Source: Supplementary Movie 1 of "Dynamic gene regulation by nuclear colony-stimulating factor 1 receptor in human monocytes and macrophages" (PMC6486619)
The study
CSF-1R is a receptor tyrosine kinase that binds the growth factor CSF-1, which drives monocytes to become macrophages. The authors study where the receptor and its ligand are found in primary human blood cells, using imaging, cell fractionation and chromatin methods.

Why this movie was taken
It accompanies images of fixed monocytes given labelled ligand. Here living adherent cells in chamber slides (the text refers to blood monocytes; the methods say only "adherent cells") were serum-deprived, stained with Hoechst for 30 min (DNA, blue), given 1 µg/mL recombinant human CSF-1 coupled to Alexa Fluor 488 (green) for 15 min, washed, then filmed. The receptor itself is not labelled. Single panel, spinning-disk microscope, one image per minute for 10 min (11 frames). No clock or scale bar is visible in the frames seen. A white circle drawn on the first frame marks one green spot; its meaning is not explained.

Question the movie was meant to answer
Where in living cells is the labelled CSF-1 found after it is added, and does its position change over minutes?

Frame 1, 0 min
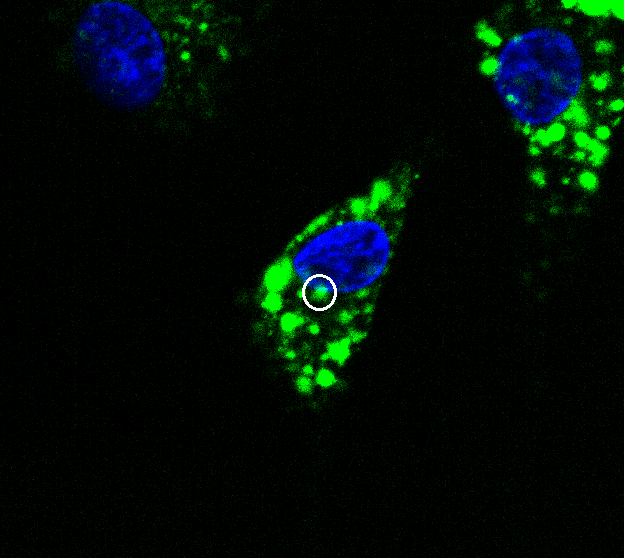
These adherent monocyte-lineage cells have already internalised much of their CSF-1: after the 15 min pulse, the ligand sits in many discrete cytoplasmic spots of varied size, with no continuous rim at the cell surface. From other work, CSF-1 dimerises CSF-1R at the plasma membrane and triggers its kinase activity; the complex is then ubiquitinated, endocytosed and carried through early and late endosomes to lysosomes. Serum deprivation probably left more receptor free to bind. The spots are therefore most likely endosomes, the largest perhaps fused or clustered compartments or macropinosomes, since CSF-1 stimulates macropinocytosis and the dose is high. The receptor is unlabelled, and Alexa 488 can outlast the protein it tagged, so a spot need not be an intact ligand–receptor complex.

Loading differs between cells: the elongated central cell and one neighbour are packed with ligand around the nucleus, while another holds only a few small, dim spots, perhaps reflecting less receptor, less uptake or a different focal plane.

The Hoechst-stained nuclei are largely free of bright ligand. The circled spot lies at the central nucleus's edge, and the heavily loaded neighbour has a small spot overlapping its nuclear margin plus faint signal over the chromatin. One optical plane cannot separate entry from a vesicle pressed against, above or below the envelope. The coming minutes will test whether such spots move.

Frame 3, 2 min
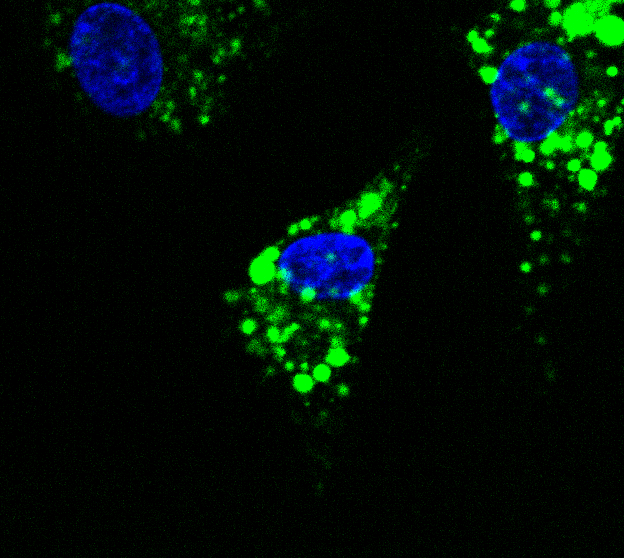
Endosomes carrying CSF-1 are being rearranged around the nuclei while the cells themselves shift. The central nucleus has turned by roughly 17° with little change of shape, and the cells' displacements differ, so stage drift alone cannot explain them; cytoskeletal pulling on the nucleus probably contributes. The 1 min frame repeats the first image, so these changes may span one minute rather than two. Large rounded compartments persist beside the nucleus, but most small spots cannot be matched between the images, as expected if vesicles move along microtubules or leave the focal plane.

More ligand now overlaps chromatin. A bright spot, possibly the circled one, overlaps the leading nuclear margin, with fainter ones along that edge and one further inside. The neighbour shows several spots well within its nuclear outline, while the earlier marginal one is no longer recognisable. This fits ligand reaching the nucleus, but equally vesicles above or below it, or in envelope folds.

All three cells also reveal more spots, including the dim cell and the tapered process toward which the neighbour's nucleus is moving. After washing, a focus shift explains this better than new uptake, so the first cell's low loading was probably partly focal.

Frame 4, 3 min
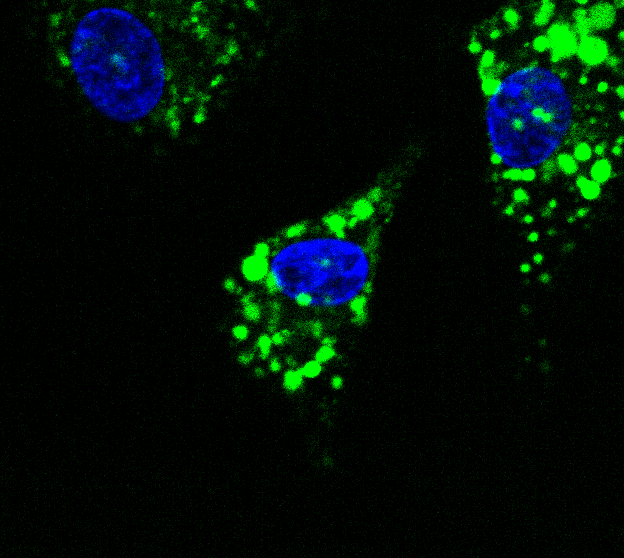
CSF-1 associated with the nuclei persists while the cells reposition. In the central cell, the bright spot at the leading nuclear margin and a fainter inner one advance with the nucleus, whereas a chain of three endosomes farther out shifts toward it. That coupling fits ligand inside the nucleus, or vesicles tethered to its envelope or caught in a fold, better than unattached vesicles drifting past.

The heavily loaded neighbour is less clear-cut. Its three overlapping spots keep roughly the same arrangement but lag the advancing nuclear outline by about a tenth of its length, so they may lie above or below it, or the nucleus may be rolling. Their brightening, like the faint spot now clearer over the third nucleus, may be focal.

The neighbour's nucleus moves into its tapered process faster than nearby endosomes, some of which now line up against its edge, probably through cytoskeletal forces.

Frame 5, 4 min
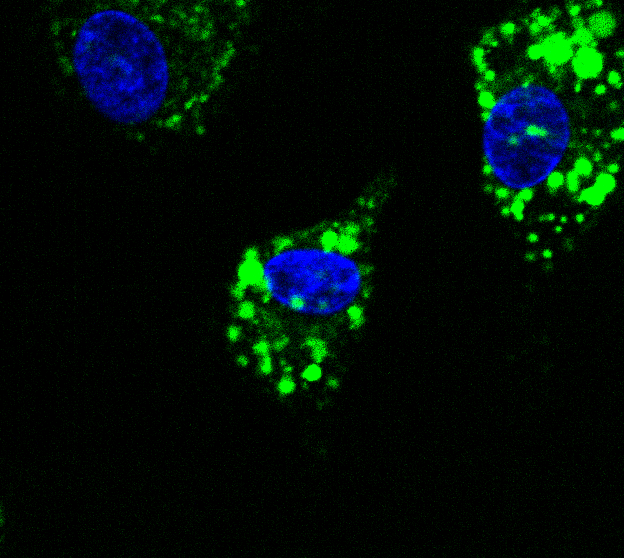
The heavily loaded neighbour's nucleus keeps moving into its process and now carries its three CSF-1 spots along. They shift almost as far as the nuclear outline and nearly keep their places within it, while the closest pair draws into one elongated patch. This weakens the earlier suggestion that they lag the nucleus: they are probably held inside it, in a fold or against its envelope, though one plane cannot say which.

The central cell's two spots now behave differently. Its nuclear edge advances past the bright marginal spot, leaving it farther inside the outline and slightly behind the chromatin. That could be ligand entering, but a vesicle being overridden or a tilting nucleus explains it as well. The fainter deep spot keeps its place in the chromatin while losing more than half its brightness, so only the deep spot clearly keeps the coupling noted at 3 min.

Endosomes in the central cell's rear process draw in against the nucleus as the labelled process shortens, probably through tail retraction, perhaps with dynein-driven transport. Those in the neighbour's process also approach its nucleus. The third cell's nuclear spot fades, as expected if its earlier clarity was focal.

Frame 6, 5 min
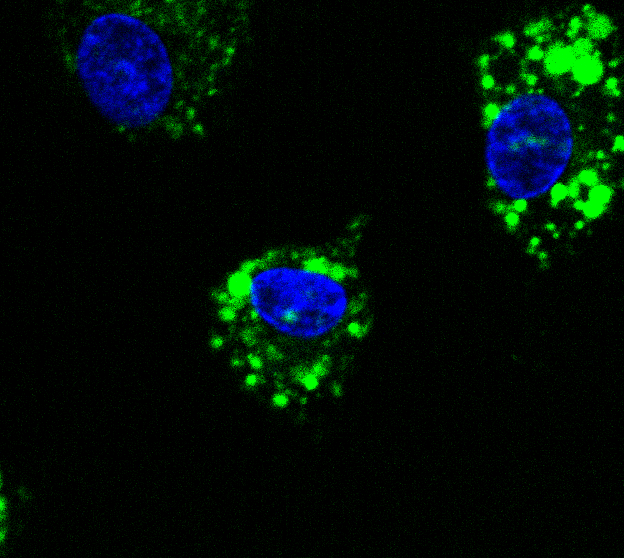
The central cell is pulling in its rear while its body moves the opposite way: the labelled rear process shrinks to a short remnant, and the nucleus advances farther than most endosomes ahead of it. This supports tail retraction during crawling, probably driven by actomyosin. The two large CSF-1 compartments behind the nucleus now form an elongated cap against it, pressed together or perhaps fusing, while the large one on its flank stays attached.

This nucleus again outpaces its bright CSF-1 spot, which now lies about twice as far inside the margin and is dimmer but no wider, so dispersal is not indicated. It lags the chromatin by about a tenth of a nuclear length, whereas the faint deep spot rides with the chromatin. Ligand moving inward would look like this, but so would a vesicle the nucleus slides over.

The neighbour's nuclear ligand still travels with the chromatin, supporting attachment or enclosure, but its patch loses about half its peak brightness. Total ligand signal falls by roughly a tenth in all three cells, consistent with bleaching; the patch's greater loss also needs defocus, spreading or loss of ligand. The edge of a fourth cell appears at the margin of the field.

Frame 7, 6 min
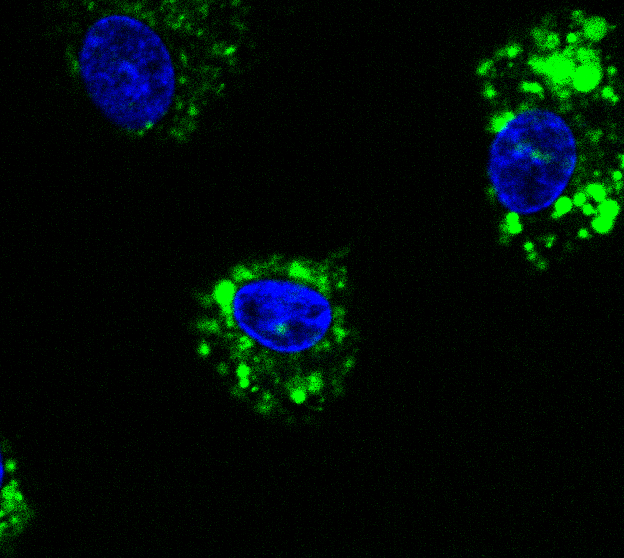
The central cell is now crawling as a unit: its rear process is almost fully withdrawn, and most trackable CSF-1 endosomes ahead of the nucleus travel roughly as far as it does. The fourth cell, glimpsed at 5 min, advances against this direction while the third nucleus barely shifts, so this is migration rather than stage drift.

The central nuclear spot persists, more compact though dimmer, which again argues against dispersal. It lies somewhat deeper inside the outline, but because it lags the sliding chromatin by about 7% of a nuclear length. A vesicle partly dragged by the nucleus, loose confinement in a fold, or slow movement inside the nucleus would all fit.

The rear cap resolves into two dimmer compartments, weakening the fusion idea.

The neighbour's nuclear band separates again into distinct spots, but without regaining its earlier brightness, so its fading is not explained by a passing loss of focus. The line turns by about 35° while the chromatin hardly turns: one end stays fixed to the chromatin and the other lags, unless a different spot is now in view. Rigid attachment of the whole line is therefore unlikely. Ligand signal keeps falling slightly in every cell.

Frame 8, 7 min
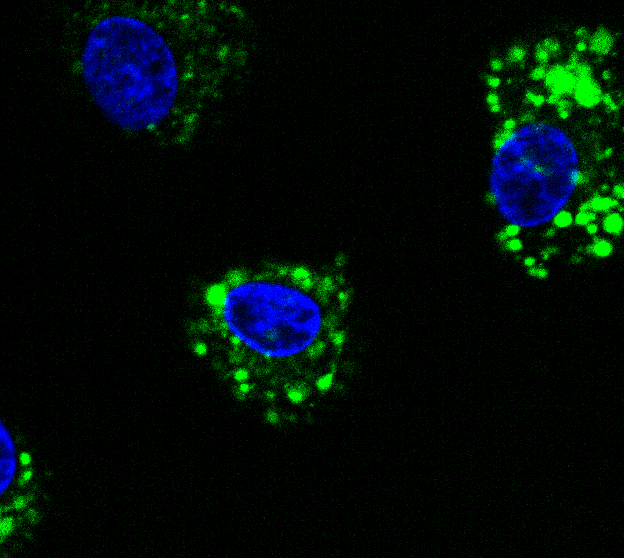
The heavily loaded neighbour is now crawling as a unit: its nucleus and most of the large CSF-1 compartments ahead of and behind it advance by nearly the same distance. Some large compartments that touched at 6 min now lie apart, so they were clustered rather than fused.

Its nuclear ligand keeps pace with the chromatin and holds nearly the same tilted arrangement, so the lag noted at 6 min did not continue and attachment or enclosure regains support. Another spot sharpens astride the nuclear edge where only a faint patch lay just inside it; a vesicle pressed on the envelope or coming into focus fits better than import.

The central nucleus slides sideways, with its large flanking endosome, while several endosomes ahead barely move. Its inner CSF-1 spot follows the sideways slide but shifts by about 5% of a nuclear length against the chromatin, and its brightness falls by more than half. The cell's total ligand signal drops only about a tenth, so bleaching alone does not explain this; leaving the focal plane probably does, but loss of ligand is not excluded. A small new spot appears at its leading margin, origin unknown.

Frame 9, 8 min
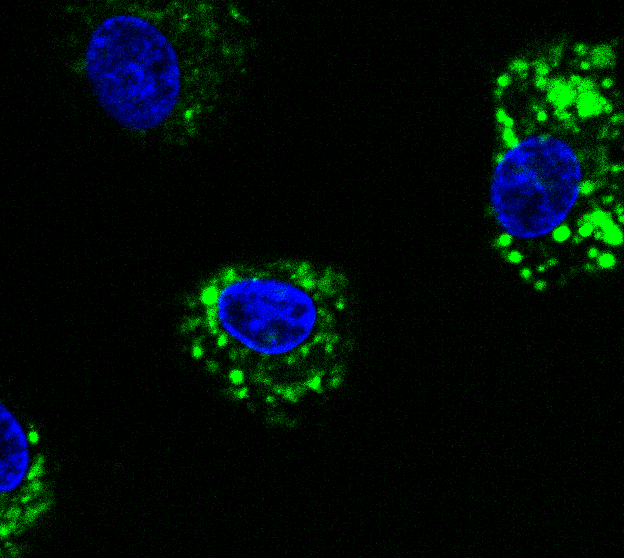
The heavily loaded neighbour keeps crawling as a unit: its nucleus and the large CSF-1 compartments on both sides advance together by roughly a tenth of a nuclear length. Separate compartments ahead of the nucleus draw back into one elongated cluster, again suggesting reversible clustering, although this plane cannot exclude fusion.

Its spot astride the nuclear edge now lies just outside it, supporting a vesicle pressed on the envelope rather than import. The tilted line of ligand farther inside nearly keeps its place but fades to faint traces. Its brightness has fallen since 4 min without recovering, and here it drops much faster than the cell's total signal, so defocus, dispersal and loss of ligand all remain possible.

The central nucleus and its flanking endosome slip farther sideways together, but forward progress stalls. Its faint inner spot persists but stays almost still while the nucleus slides past, and lies slightly nearer the margin, arguing against steady inward movement and against firm attachment to chromatin. The small marginal spot seen at 7 min is gone, so it was transient or briefly in focus.

The fourth cell moves farther in, carrying elongated ligand patches, probably tubular or aligned endosomes, or vesicles smeared by motion.

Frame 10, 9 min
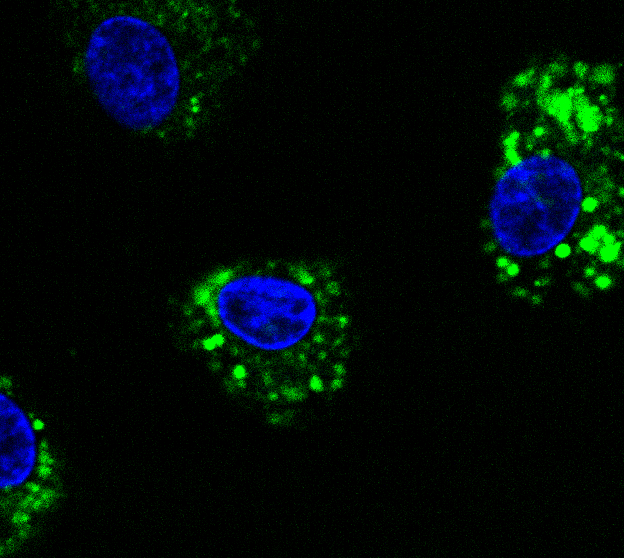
The heavily loaded neighbour crawls faster, its nucleus advancing by nearly a fifth of its length, about one and a half times the previous step. The large CSF-1 compartments on its flank and behind it travel almost as far, consistent with an endosomal system carried with the moving cell body. Its elongated cluster opens into rounded compartments, again supporting clustering over fusion. A chain at the nucleus's rear edge compacts, probably as the nucleus and cytoskeleton reposition it.

In this nucleus, faint ligand traces keep roughly their places relative to the chromatin, with no clear accumulation. The nucleus leaves a marginal spot behind at its rear edge, as expected for an external vesicle.

The central nucleus edges slightly backward while larger endosomes ahead barely move, so its advance remains stalled. Its flanking endosome blurs into a band, probably through defocus or motion, and its inner spot is barely detectable.

The fourth cell's elongated patches now look like separate spots, favouring aligned or motion-smeared endosomes over stable tubules.

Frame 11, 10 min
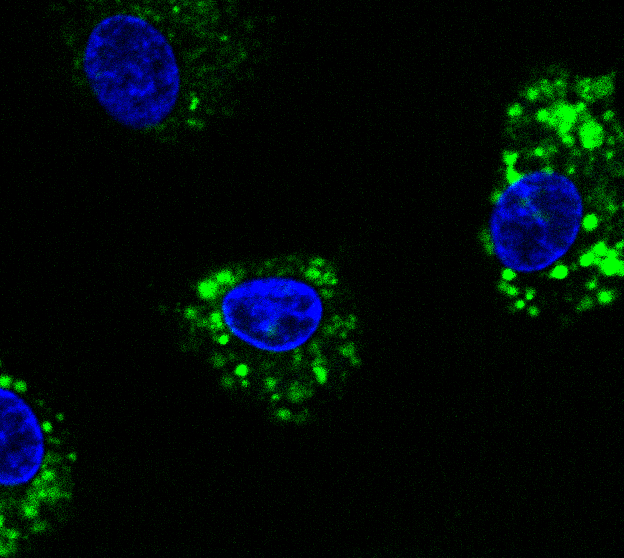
The heavily loaded neighbour keeps crawling, its nucleus advancing by about a sixth of its length. The large CSF-1 compartments on its flank, ahead and behind travel about as far, so most endosomal displacement here is carriage with the cell body. The chain at its rear nuclear edge stays in contact with the nucleus, suggesting coupling through the envelope or perinuclear cytoskeleton.

Its nuclear ligand sharpens again into two small patches, both at nearly the same positions relative to the chromatin. They brighten modestly, without a visible source, so part of the earlier dimming was probably focal; they remain far dimmer than at 3 min. Persistence fits tethering or enclosure, but one plane cannot separate intranuclear ligand from an envelope fold.

The central nucleus slides back a little and turns back by about 9°, while its flanking band resolves into rounded compartments. Its inner spot roughly doubles in brightness yet stays nearly still, so it again lags the moving nucleus, now in the opposite direction. That fits a vesicle above or below the nucleus better than ligand bound to chromatin. The fourth cell advances with its endosomes.

By 10 min, CSF-1 remains overwhelmingly cytoplasmic, and its total signal in the central cell is about half that at 2 min. A small nucleus-associated fraction persists, with no progressive accumulation or unambiguous import.

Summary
After surface binding, CSF-1 normally enters monocyte-lineage cells with CSF-1R, which is ubiquitinated, internalised and degraded in lysosomes (PMC12504418). Here the cells had completed much of that uptake before filming: at 0 min, after the 15 min pulse, ligand filled many cytoplasmic compartments, probably endosomes or macropinosomes, without a continuous surface rim. The 1 min frame repeats the first image, so the movie holds ten distinct images. From 0 to 6 min the central cell withdrew its rear process while its nucleus turned by about 30° and advanced. The nucleus then slid sideways and stalled by 8 min, the cell now rounder, with smaller, dimmer ligand compartments. The heavily loaded neighbour crawled throughout, its nucleus travelling roughly one and a half nuclear lengths with many endosomes carried along. A fourth cell, first visible at about 5 min, moved the opposite way, while the third nucleus moved little. Large compartments repeatedly joined and separated, favouring clustering over stable fusion. Ligand signal rose in all three cells between the first two distinct images, probably with focus, then declined. A few spots overlapped nuclei without building up.

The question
The movie answers this partly. Labelled CSF-1 lies overwhelmingly in cytoplasmic compartments, many near the nucleus, in every frame. These compartments do change position, through local rearrangement and carriage with crawling cells (0, 3, 6 and 10 min). A small fraction overlaps nuclei: the marginal spot at 0 min, clearer spots within two nuclei at 3 and 6 min, fainter ones at 8 to 10 min. The central spot, possibly the circled one, lies farther inside the margin at 6 min than at 3 min, which is compatible with entry. However, it goes no deeper afterwards and usually lags the nucleus, even when the nucleus slides back at 10 min, as expected for a vesicle above or below it. One optical plane cannot settle this, and no progressive nuclear accumulation appears. Signal also reports dye, not necessarily intact ligand or receptor.

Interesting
First, nuclear spots differ in their coupling. In the neighbour, one keeps within about 3% of a nuclear length of its chromatin position at each step while the nucleus travels about one nuclear length (3–10 min); the bright central spot slips by 5–10% in most steps after 3 min. The coupled spot could be tethered to the envelope, caught in a fold, or inside the nucleus. In other cells, endosomes dock on the nuclear envelope (PMC4579783) or in its invaginations (PMC5362417) and pass cargo inward. I am fairly sure of the coupling, unsure of its cause. Fast z-stacks with labelled lamin and inner nuclear membrane, then correlative electron microscopy, would separate these.

Second, ligand signal falls by about 40–50% in the central and third cells from their peaks at 2–3 min to 10 min, and falls too in the neighbour, while the nuclei stay sharp. A parallel decline suggests bleaching, though degradation, recycling or focus could contribute; confidence is low. Nuclear spots fade faster than the cells do. Volumetric imaging with Rab5, Rab7 and lysosome markers, plus a bleaching control, would test it.

Third, cells crawl in different directions after stimulation, one retracting its rear. CSF-1 is known to stimulate macrophage motility (PMC3296313), and uniform ligand might trigger undirected movement. The motion is clear; its dependence on CSF-1 is untested without an unstimulated control. Compare tracks from more cells with and without CSF-1 or a CSF-1R kinase inhibitor.

